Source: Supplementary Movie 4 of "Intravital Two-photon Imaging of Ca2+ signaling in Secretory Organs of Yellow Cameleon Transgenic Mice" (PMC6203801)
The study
The authors use mice carrying the genetically encoded calcium sensor YC3.60 and two-photon microscopy to follow intracellular calcium in pancreas, salivary gland and lacrimal gland, both in isolated organs and in living animals.

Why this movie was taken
It is part of the ex vivo testing of the sensor. A salivary gland dissected from an 8-week-old male YC3.60 mouse is perfused with saline, then with the calcium ionophore ionomycin (10 µM, 4 min in the methods); an "Ionomycin" label appears on frames. Single panel: pseudo-colour shows the YFP/CFP FRET ratio, which goes up with calcium, from dark blue (0.8) to dark red (about 1.9). In this gland the paper reports the probe in stellate myoepithelial cells, which surround acinar cells, and in parts of the acinar cell cytoplasm. Methods give about 1 frame per second for 8 min, to 10 µm depth. A scale bar and clock are printed but hard to read.

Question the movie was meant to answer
Does the FRET ratio in salivary gland cells change with ionomycin, and if so where, when and for how long?

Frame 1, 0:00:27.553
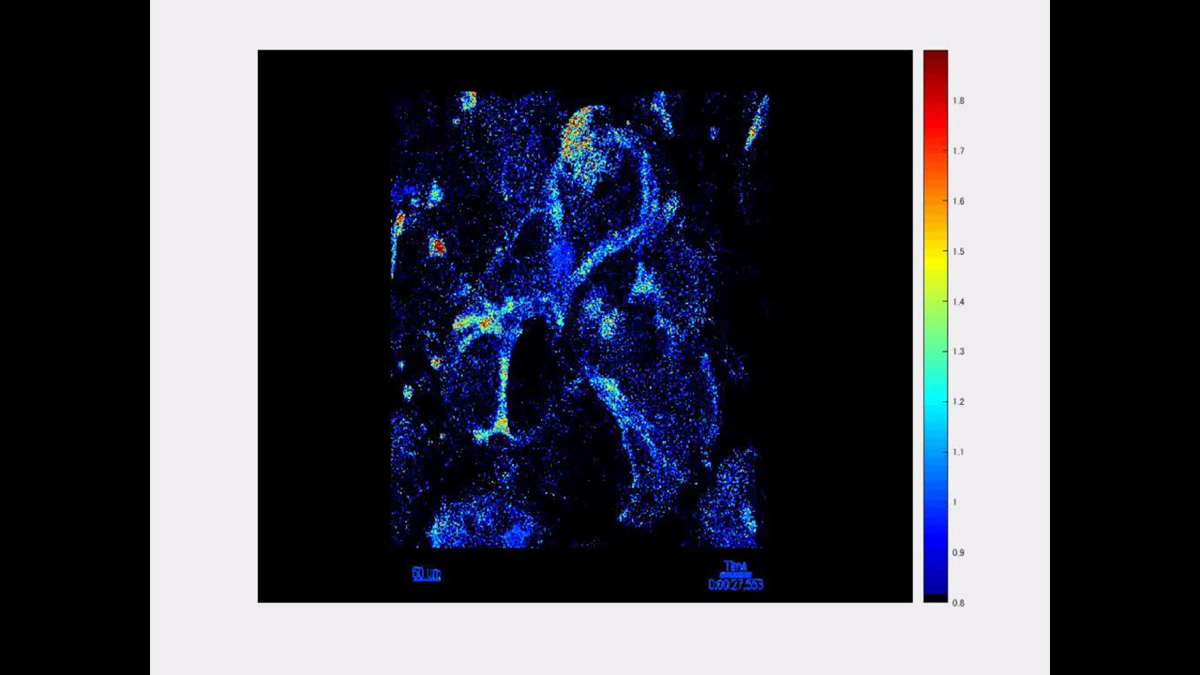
The salivary gland makes fluid and protein in acini, clusters of secretory cells around a small lumen, and stellate myoepithelial cells grip each acinus from outside with long contractile arms. Both use calcium. In acinar cells, nerve transmitters release it from the ER near the lumen to open the chloride channels that drive fluid secretion (PMC8352588); in myoepithelial cells of the related lacrimal gland it is needed for contraction (PMC8626846). YC3.60 reports calcium as a rising YFP/CFP ratio when its calmodulin binds it. Ionomycin will bypass receptors by carrying calcium across membranes, testing whether the sensor can respond in each cell.

No ionomycin label is shown yet, so I read this as the saline baseline. Branching arms, most likely myoepithelial, curve around dim rounded areas that are probably acini, where the probe gives only sparse, low-ratio signal. Most arms sit near 1.0–1.3, and a swelling where several meet is about 0.9–1.0, consistent with low resting calcium. I call it a probable cell body with caution: if the scale bar reads 50 µm, it is about 50 µm across, against 10–15 µm for myoepithelial bodies in lacrimal gland (PMC6028591), so either the bar or the identity may be wrong. Rest is not uniform: one branch point, a cap-like patch and a few small profiles reach 1.5 or more. These could be spontaneously active or dissection-stressed cells, or noise from few photons; one frame cannot separate these.

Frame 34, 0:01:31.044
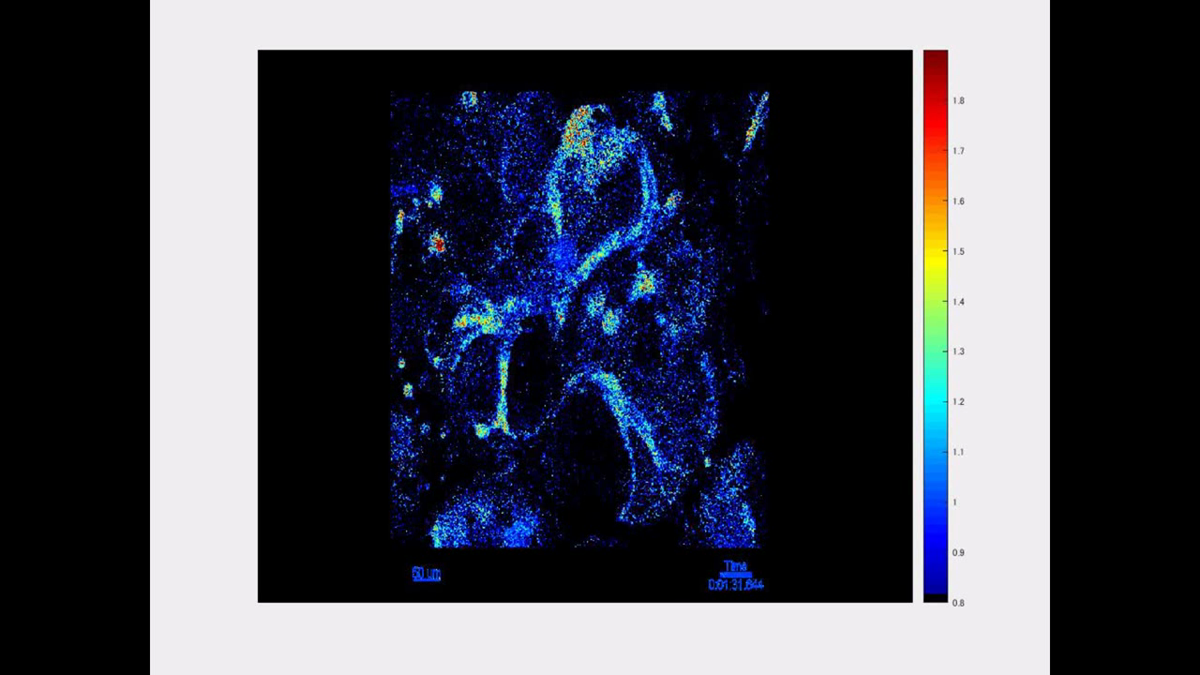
The gland is still holding a steady resting calcium level. Over about a minute, no rise spreads through the myoepithelial arms or the probable acini, and no ionomycin label has appeared. Most arms stay near 1.0–1.3 and the probable cell body near 0.9–1.0, as expected if pumps in the plasma membrane and ER are balancing calcium leak.

The small high-ratio profile beside the acini stays near 1.8, and the cap-like patch remains raised throughout. That persistence weakens my earlier suggestions of photon noise or brief spontaneous activity. Sustained calcium loading in damaged cells is possible, but so is autofluorescence giving a fixed false ratio.

The triangular profile between acini reads slightly higher, while the lower branch point reads slightly lower. Some arms look more sharply outlined, and a thin process bordering one acinus becomes more continuous. These small, opposing changes fit slow tissue or focus drift better than a coordinated calcium response or contraction.

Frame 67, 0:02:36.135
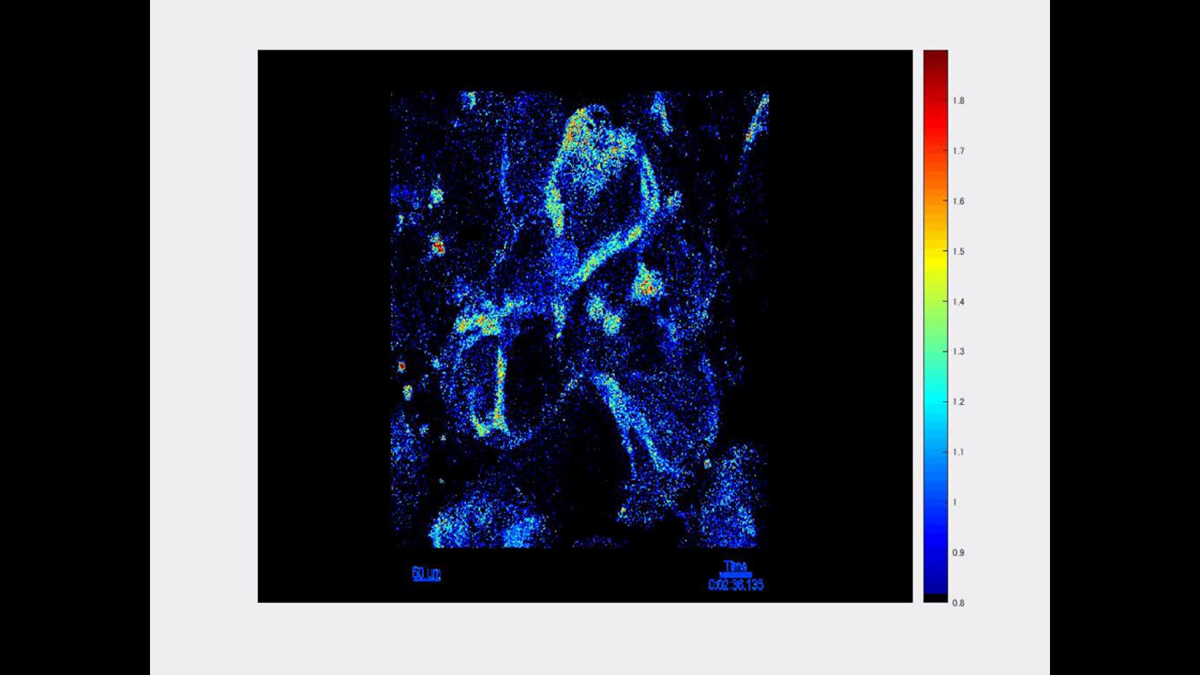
The gland is still close to rest: no ionomycin label has appeared by this image, and no abrupt calcium rise spreads through the myoepithelial network. The probable cell body stays near 0.9–1.0 while its arms remain mostly at 1.0–1.3, so this cell is still keeping its calcium low two and a half minutes into the recording.

The baseline is not perfectly flat, however. The diagonal arm and the upper swelling have each crept up by about 0.05–0.1 over this minute, and the triangular profile reaches about 1.4–1.6 in its core. Because this is gradual and precedes the drug, a slow focus shift into brighter parts of the arms, or a slow calcium load from handling, is more likely than ionophore entry.

Which parts of the cells are in view also changes. A curved process emerges along the outer side of the left acinus, so that arms now seem to embrace it from both sides, while its lower branch point gives way to a short curved segment. These structures come in at low to moderate ratios. The left acinus shortens by only a few percent over this minute, too little to tell contraction from settling tissue or focus drift.

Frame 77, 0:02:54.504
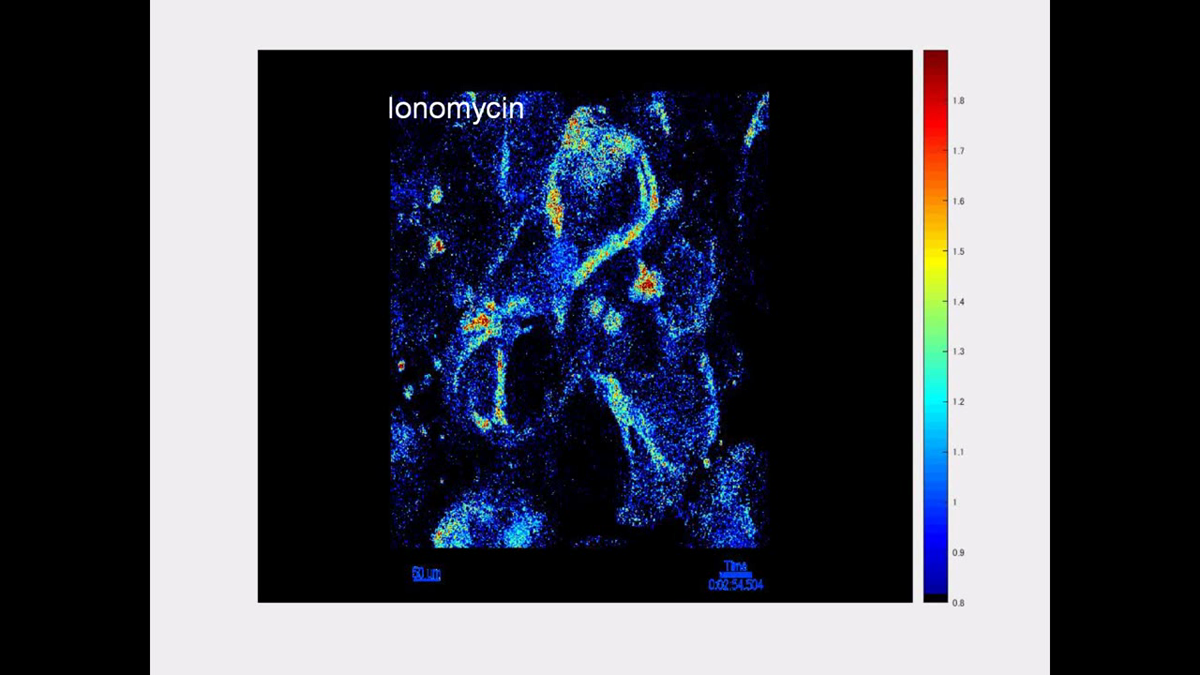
Calcium is now starting to climb in the myoepithelial network as ionomycin reaches the gland. The movie renews its image only every 9 s, and in the first new image after the label the branch point above the left acinus, the swelling on the upper arm and the triangular profile have already risen; by the second, their hottest patches reach roughly 1.6–1.8. The straight and diagonal arms follow more modestly, and the forked arm goes from about 1.1 to 1.2–1.4. This step is far faster than the slow creep before it and appears in several places at once, so drift alone is unlikely. The ionophore is probably emptying ER stores and letting calcium in from outside faster than pumps can clear it.

Cells filled with granular signal respond too. In the domed mass below the left acinus, probably an acinus or duct cut across, both flanks step up by nearly 0.1, and low-ratio signal begins to fill in along the rims of the right-hand acini. The probable cell body stays near 0.9–1.0, perhaps because thin arms load faster, or because it belongs to another cell. The small profile near 1.8 barely changes, fitting saturation or autofluorescence.

The left acinus also begins to shorten, its lower rim and upper branch point drawing slightly together. This is the first hint of contraction, still too small to trust.

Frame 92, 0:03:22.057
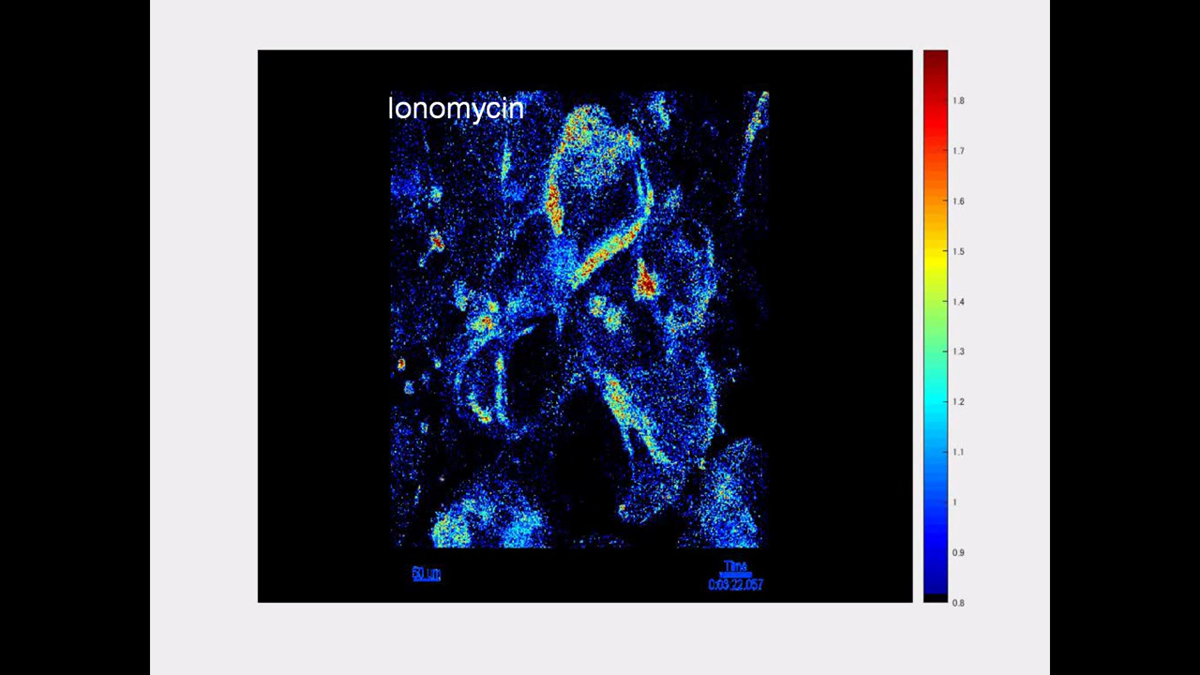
The left acinus is now visibly shortening, as expected if its myoepithelial arms are contracting on the calcium they have just received. Its lower rim and the branch point above it draw together, so the gap between them is about 14% smaller than before the label, and the outer process closes in on the straight arm. Spacing between the cell body, forked arm and triangular profile scarcely changes, so this is not a shift of the whole field. An oblique process sliding through a moving focal plane could mimic part of it.

Calcium is meanwhile diverging. The diagonal arm climbs to about 1.5–1.6 and the forked arm to 1.4–1.5, while the triangular profile stays above 1.8, near the top of the scale. Around the left acinus, the branch point drops to about 1.4–1.5 and the straight arm to 1.2–1.3, mostly by 3:13. Continued ionophore entry could explain the risers; the fallers may have spent their ER store and now be pumping calcium out, though their outlines also thin.

The probable cell body edges up to about 1.0–1.1, hinting at a weak, delayed rise. The domed mass below the left acinus holds its small elevation, and the rims of the right-hand acini fill in with low-ratio signal, suggesting a weak rise in acinar cells as well.

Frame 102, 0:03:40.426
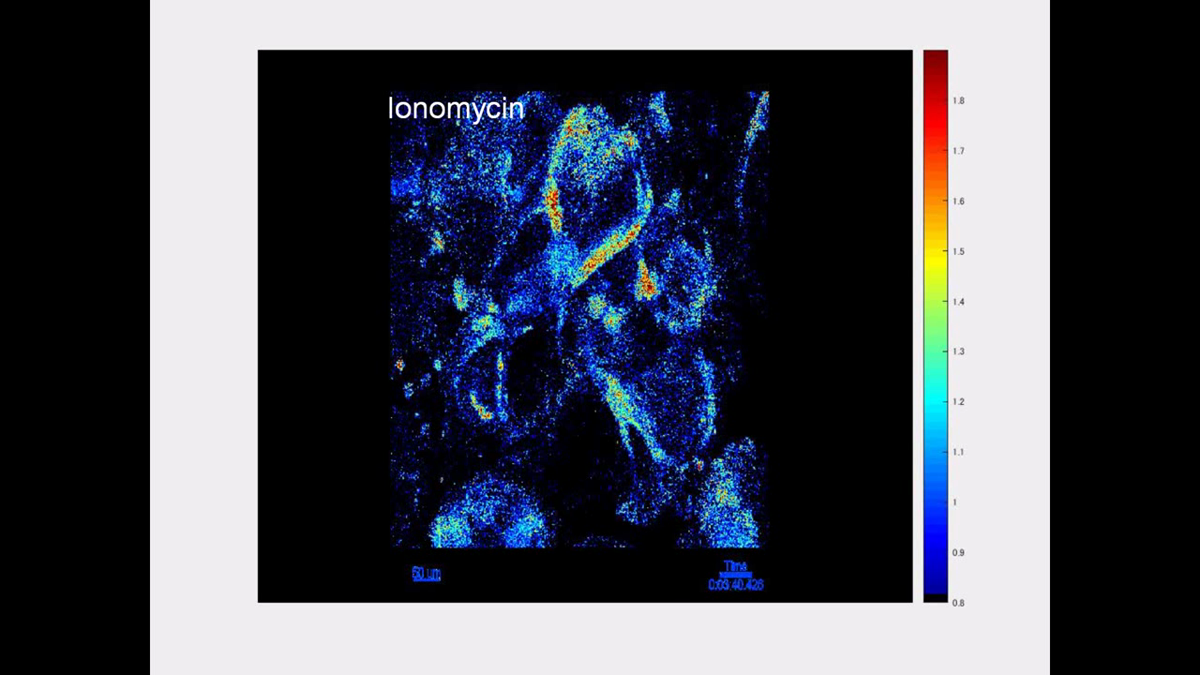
The myoepithelial calcium response is levelling off into a plateau in some arms while it keeps declining in others. The diagonal arm holds at about 1.5–1.7 and the upper swelling at 1.6–1.8, nearly a minute after the rise began, so ionophore-driven entry there is probably balanced by pumping rather than being a brief store release.

The branch point above the left acinus sinks further to about 1.2–1.4, the triangular profile eases slightly from its peak, and the forked arm slips a little. The short curved segment inside the left acinus remains high, so recovery is not uniform even around one acinus. The probable cell body stays near 1.0–1.1, a weak response at most.

The left acinus stays shortened although calcium in two of its arms is falling, and the domed mass below it is carried upward too. A contracted state that outlasts the local calcium rise would suit smooth-muscle-like cells, but tilting tissue could also move these parts together.

The granular masses now differ: the domed mass begins to recover, while the mass beyond the forked arm starts to rise, with warmer patches appearing inside it. Cytoplasm of the right acinus remains faint and low, though its rim still shows more signal than at rest.

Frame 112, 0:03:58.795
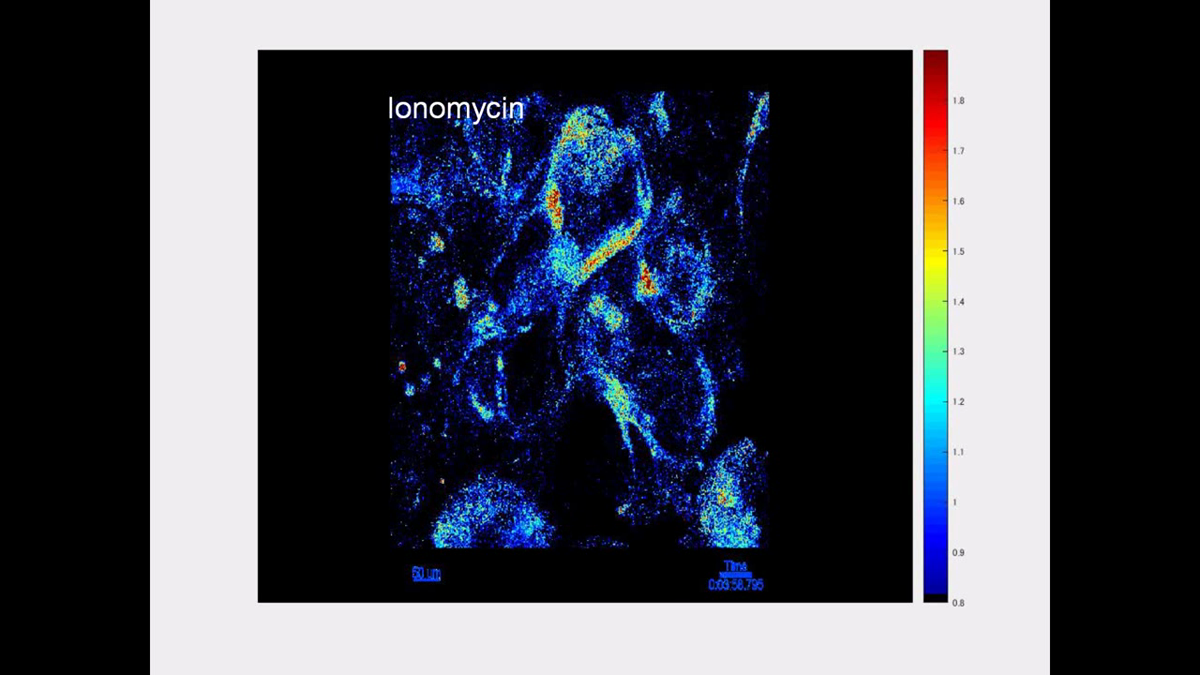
The myoepithelial network is still in its plateau, with calcium held high in some arms while others keep recovering. The upper swelling stays near 1.7–1.8 and the triangular profile is still high, over a minute after the rise began, so entry through ionomycin probably still matches what the pumps remove there. The diagonal arm eases only slightly.

The short curved segment inside the left acinus, which had stayed high, now falls in steps from about 1.5–1.7 to 1.2–1.4, joining the decline of its neighbours. Its shape persists as the ratio drops, so calcium clearance is plausible, though a focal contribution remains possible. The acinus itself stays shortened while this happens, so any contraction has not relaxed along with the calcium.

The probable cell body moves the other way, to roughly 1.1–1.2, which strengthens the case for a slow, weak rise. Its larger volume may load more slowly than thin arms. The granular mass beyond the forked arm also keeps climbing as a late responder, with a warm centre near 1.4–1.5, whereas the domed mass below the left acinus is almost back to its resting ratio.

Fine processes sharpen beyond the upper acinus while cytoplasm below the forked arm fades, indicating continued tissue or focus shift.

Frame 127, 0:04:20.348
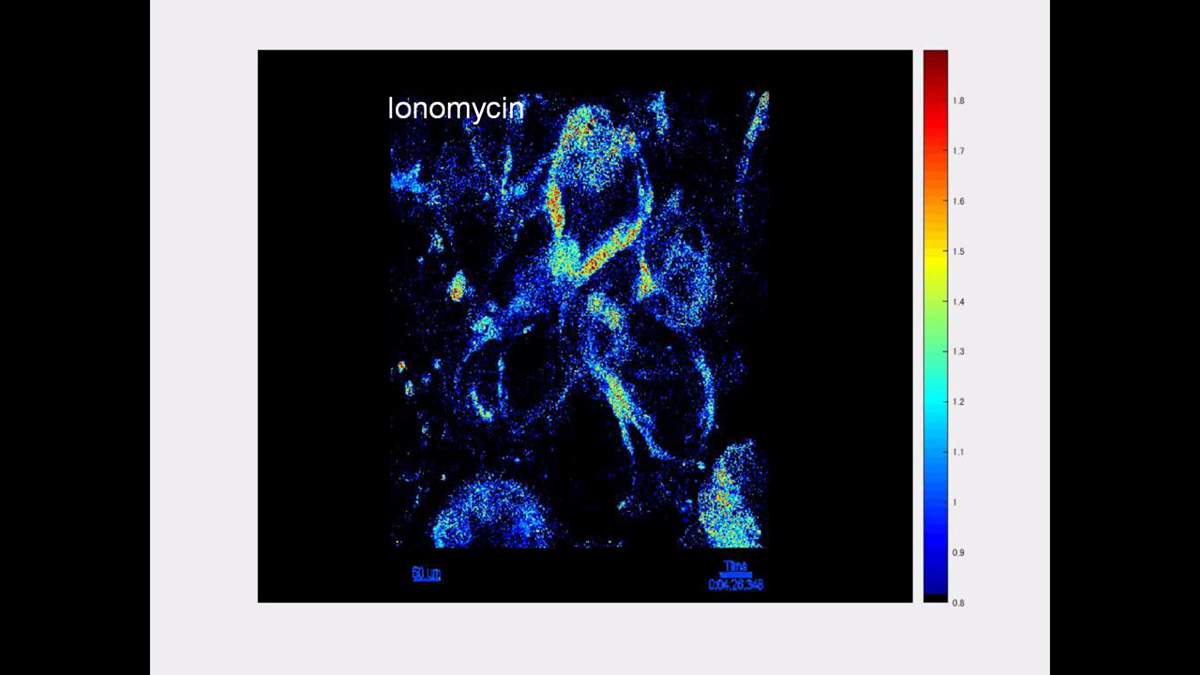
The probable cell body is now clearly joining the calcium response, well over a minute after its neighbours. It rises step by step from about 1.1–1.2 to 1.2–1.4 over this interval (the printed clock reads 4:26) and holds its position, so a delayed rise now looks more likely than weak loading or drift. Its larger volume and stronger local buffering or pumping could slow the build-up, though calcium spreading in from an attached arm is also possible.

The diagonal arm beside it holds at about 1.5–1.7, so ionophore entry and clearance still seem balanced there. The triangular profile falls from above 1.8 to about 1.5–1.6 and narrows, so recovery and a focal shift are both possible. The branch point above the left acinus also sinks, to roughly 1.1–1.2, while a small profile outside that acinus climbs to about 1.5–1.7. The small profile that had stayed near 1.8 since the start is now fading and shrinking, probably out of focus. The cells thus remain out of step.

The granular mass beyond the forked arm continues to rise, so late loading is not confined to the stellate cells. The left acinus is now near its shortest, about a fifth shorter than at 1:31, although its arms have largely recovered, so relaxation lags well behind calcium clearance if this is contraction.

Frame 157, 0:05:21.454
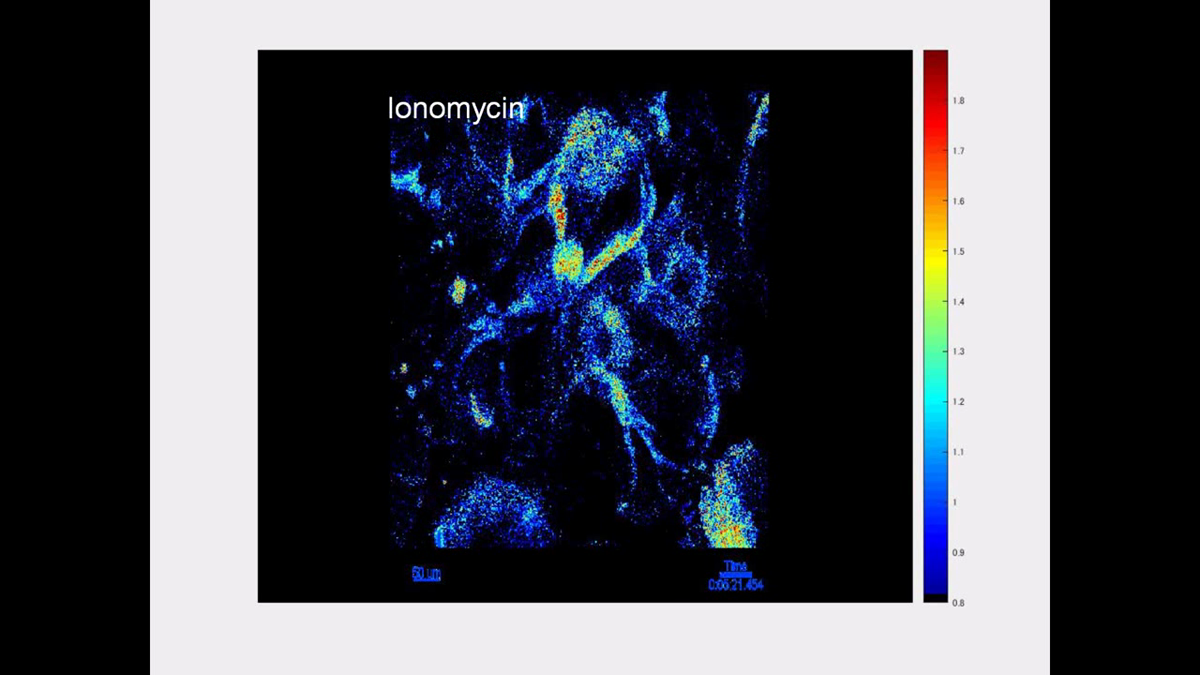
Calcium keeps accumulating in the probable cell body while it clears or levels off elsewhere, so this compartment is now catching up with its neighbours. Its ratio climbs steadily from about 1.2–1.4 to 1.4–1.5, more than two minutes after the response began. The diagonal arm beside it eases to about 1.4–1.6, so the two nearly match. This fits slow loading of a larger, better-buffered volume, with continuing ionophore entry, though calcium diffusing in from a connected arm remains possible.

The granular mass beyond the forked arm has also kept rising since about 3:40, and its lower part now reaches about 1.5–1.6. Its cells fill the mass with cytoplasmic signal rather than forming arms, so they are probably acinar or ductal, which would make this a slow epithelial response.

The triangular profile loses most of its high signal between about 4:35 and 4:53 and ends as a thin process near 1.1–1.3. Pumping could lower its calcium, but the change of shape suggests that it is also leaving focus. The upper swelling still holds patches at 1.6–1.8, while the forked arm slips only slightly.

The left acinus now begins to lengthen again, its lower rim moving back after more than a minute held short. Slow relaxation would look like this, although a returning focal plane would too.

